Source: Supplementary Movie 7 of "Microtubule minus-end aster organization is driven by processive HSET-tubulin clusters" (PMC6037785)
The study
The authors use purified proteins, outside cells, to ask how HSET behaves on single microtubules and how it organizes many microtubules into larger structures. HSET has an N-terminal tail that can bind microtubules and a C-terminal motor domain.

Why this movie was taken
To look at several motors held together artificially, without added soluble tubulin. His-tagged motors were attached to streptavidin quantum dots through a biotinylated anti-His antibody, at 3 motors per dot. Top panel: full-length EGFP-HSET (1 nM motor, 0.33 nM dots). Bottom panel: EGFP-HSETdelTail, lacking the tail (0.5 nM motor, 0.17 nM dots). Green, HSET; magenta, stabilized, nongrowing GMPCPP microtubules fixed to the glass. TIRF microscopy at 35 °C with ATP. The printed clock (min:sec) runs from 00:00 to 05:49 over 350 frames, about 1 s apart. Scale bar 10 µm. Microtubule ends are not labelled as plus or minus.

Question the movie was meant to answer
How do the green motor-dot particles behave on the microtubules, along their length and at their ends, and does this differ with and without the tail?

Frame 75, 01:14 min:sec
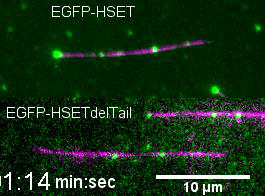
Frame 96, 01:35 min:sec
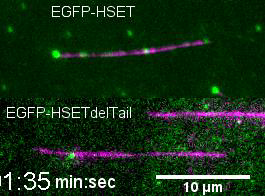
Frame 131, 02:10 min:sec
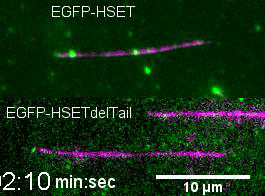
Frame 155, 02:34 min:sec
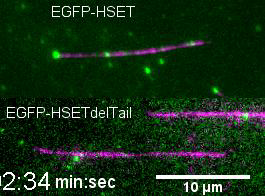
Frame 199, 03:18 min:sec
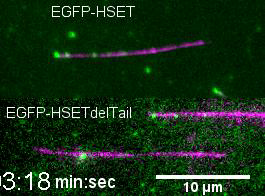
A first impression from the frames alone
Most of the full-length end cluster leaves in one step, just as a bright team lands nearby and then rebuilds it. Seen: the end is bright at 01:59 and through 02:08. By 02:09 only weak signal remains, while a bright particle that landed about 2 µm inward at 02:08 walks to the end and restores the signal by about 02:22. Established: dots that bind and release independently should leave in several steps. Inference: the cluster was one crosslinked unit, or its attachment failed cooperatively. The landing one second earlier may be chance, or an arriving aggregate may have disturbed or exchanged with the cluster.

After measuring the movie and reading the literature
Most of a motor clump leaves at once
Once in this six-minute movie, a bright clump of kinesin-coated dots parked at a microtubule's end lost well over half its light within one second, just after another bright clump landed 2 µm away, but one event cannot show that the newcomer knocked it off.

HSET walks toward microtubule minus ends when several motors are joined, and its tail helps the team stay there. The first reader saw the bright clump at the end of a full-length filament mostly vanish within a second, just as another bright particle landed nearby.

What cannot be tested comes first. The movie is clipped, one-colour and about one frame per second, so it cannot show whether the lost light was one body or several, or whether the landing caused the loss. It is one event at one end.

The event itself is real. Depending on the measure the end loses 55-76% of its signal between frames 129 and 130. The step is 13 times normal frame-to-frame variation. Background, filament and a stuck spot hold steady. The newcomer appears one frame earlier, 2.1 µm inward, while both spots are at full brightness, so it is probably a second particle. It walks in at about 8.2 µm/min. The end had already begun to brighten before it merged, so it did not rebuild the clump alone.

A faint haze and then a blob beside the end in frames 130-132 could be the departing body. That path occurs in only 1 of 348 windows, but I chose it after looking.

I favour a plain reading: a linked multi-dot body or aggregate let go as a unit. Seven bright particles appear whole on this filament. At one tailless end, 4 of 4 bright dwell periods end in a one-frame fall, so abrupt departure is ordinary; one of those four looks like a hop inward, which keeps a hop alive as a minor rival. The full-length end grew as later teams arrived, so separate teams may have joined before leaving. The ring measurement hints at this but is inflated by the clump's outward shift of about 0.25 µm.

The landing is weak evidence of cause. The chance overlap is 1-4% after the fact, and 6 of 7 bright landings were followed by no fall beyond 2 SD. One fact leans the other way: the second-largest loss, at frame 216, coincides with a dim landing, though that could be a hop.

The paper plots this filament in Fig. 5a, gap included, without comment, and reports that motor-dots dwell and unbind. Supplementary Fig. 5 does not address it. What is left as new is the one-step loss of most of an accumulated end signal, seen once. Two dot colours at higher frame rate would show whether teams leave together.

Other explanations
1. Arrival disturbed or displaced the cluster (about 13%). For: one-second timing; end signal up about 20% in frame 129. Chance of any of 7 bright landings falling in a given two-frame window 4.0%; of the 2 within about 3.5 µm, 1.2%, both chosen afterwards. A second, smaller coincidence: the second-largest loss (frame 216) accompanies a dim landing. Against: 2 µm is beyond contact; 6 of 7 bright landings gave no fall beyond 2 SD, and 4 of 5 dim ones gave falls of 9 units or less.
2. Cooperative release of unlinked dots, e.g. crowding or overhang (about 12%). For: the cluster centre lay about 0.25 µm outside the remnant. Against: nothing separates it from one linked body here.
3. Several losses inside one 1 s interval (about 9%). Cannot be excluded.
4. The cluster hopped inward and is the newcomer (about 5%). For: in the tailless panel at frame 121 the end empties while a bright spot appears about 1-2 µm inward and is nearer the end at frame 123, which looks like a hop; frame 216 may be a small one. Against: in the full-length event both spots are at full brightness together in frame 129, and the unsaturated ring rises rather than halves.
5. Focus, bleaching, splice or drift (under 1%): controls steady.

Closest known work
PMC6037785 (source, opened): nearest. Same filament plotted in Fig. 5a; end dwelling and unbinding measured per particle. Left as new: describing that most of an accumulated end signal leaves in one step, and the timing with a landing; n = 1. PMC6139881 (opened at passages): model in which neighbouring kinesin-1 motors raise each other's detachment on crowded filaments; shares the idea of motor-induced release, but by direct contact, for single motors, not for kinesin-14 end clusters. Seen only in search results, not opened: PMC8044202 (kinesin-8 walking and slipping), PMC6028548 (Kif18b tail tethering at ends). Varga 2009 on kinesin-8 cooperation is a memory lead seen only in a reference list. My searches found no report of whole-cluster loss from a kinesin-14 end.

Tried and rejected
Focus change, drift, lamp flicker, duplicated frames: rejected. Newcomer as the hopped cluster: unlikely. Landings causing losses in general: 1 of 7 bright and at most 1 of 5 dim landings go with a notable fall, so not supported. Counting arrivals in the lost body from the outer ring: inconclusive, position-sensitive. Aggregate stripping a second filament's end at frame 131: looks unchanged by eye; my automatic box was misplaced, so no number. My first report listed tailless-end departures at 121, 137 and 246; the check gives 121, 137, 151 and 247, and 121 looks like a hop rather than a loss to solution. The first report's 'three quarters' came from the ring alone and is now 55-76%.

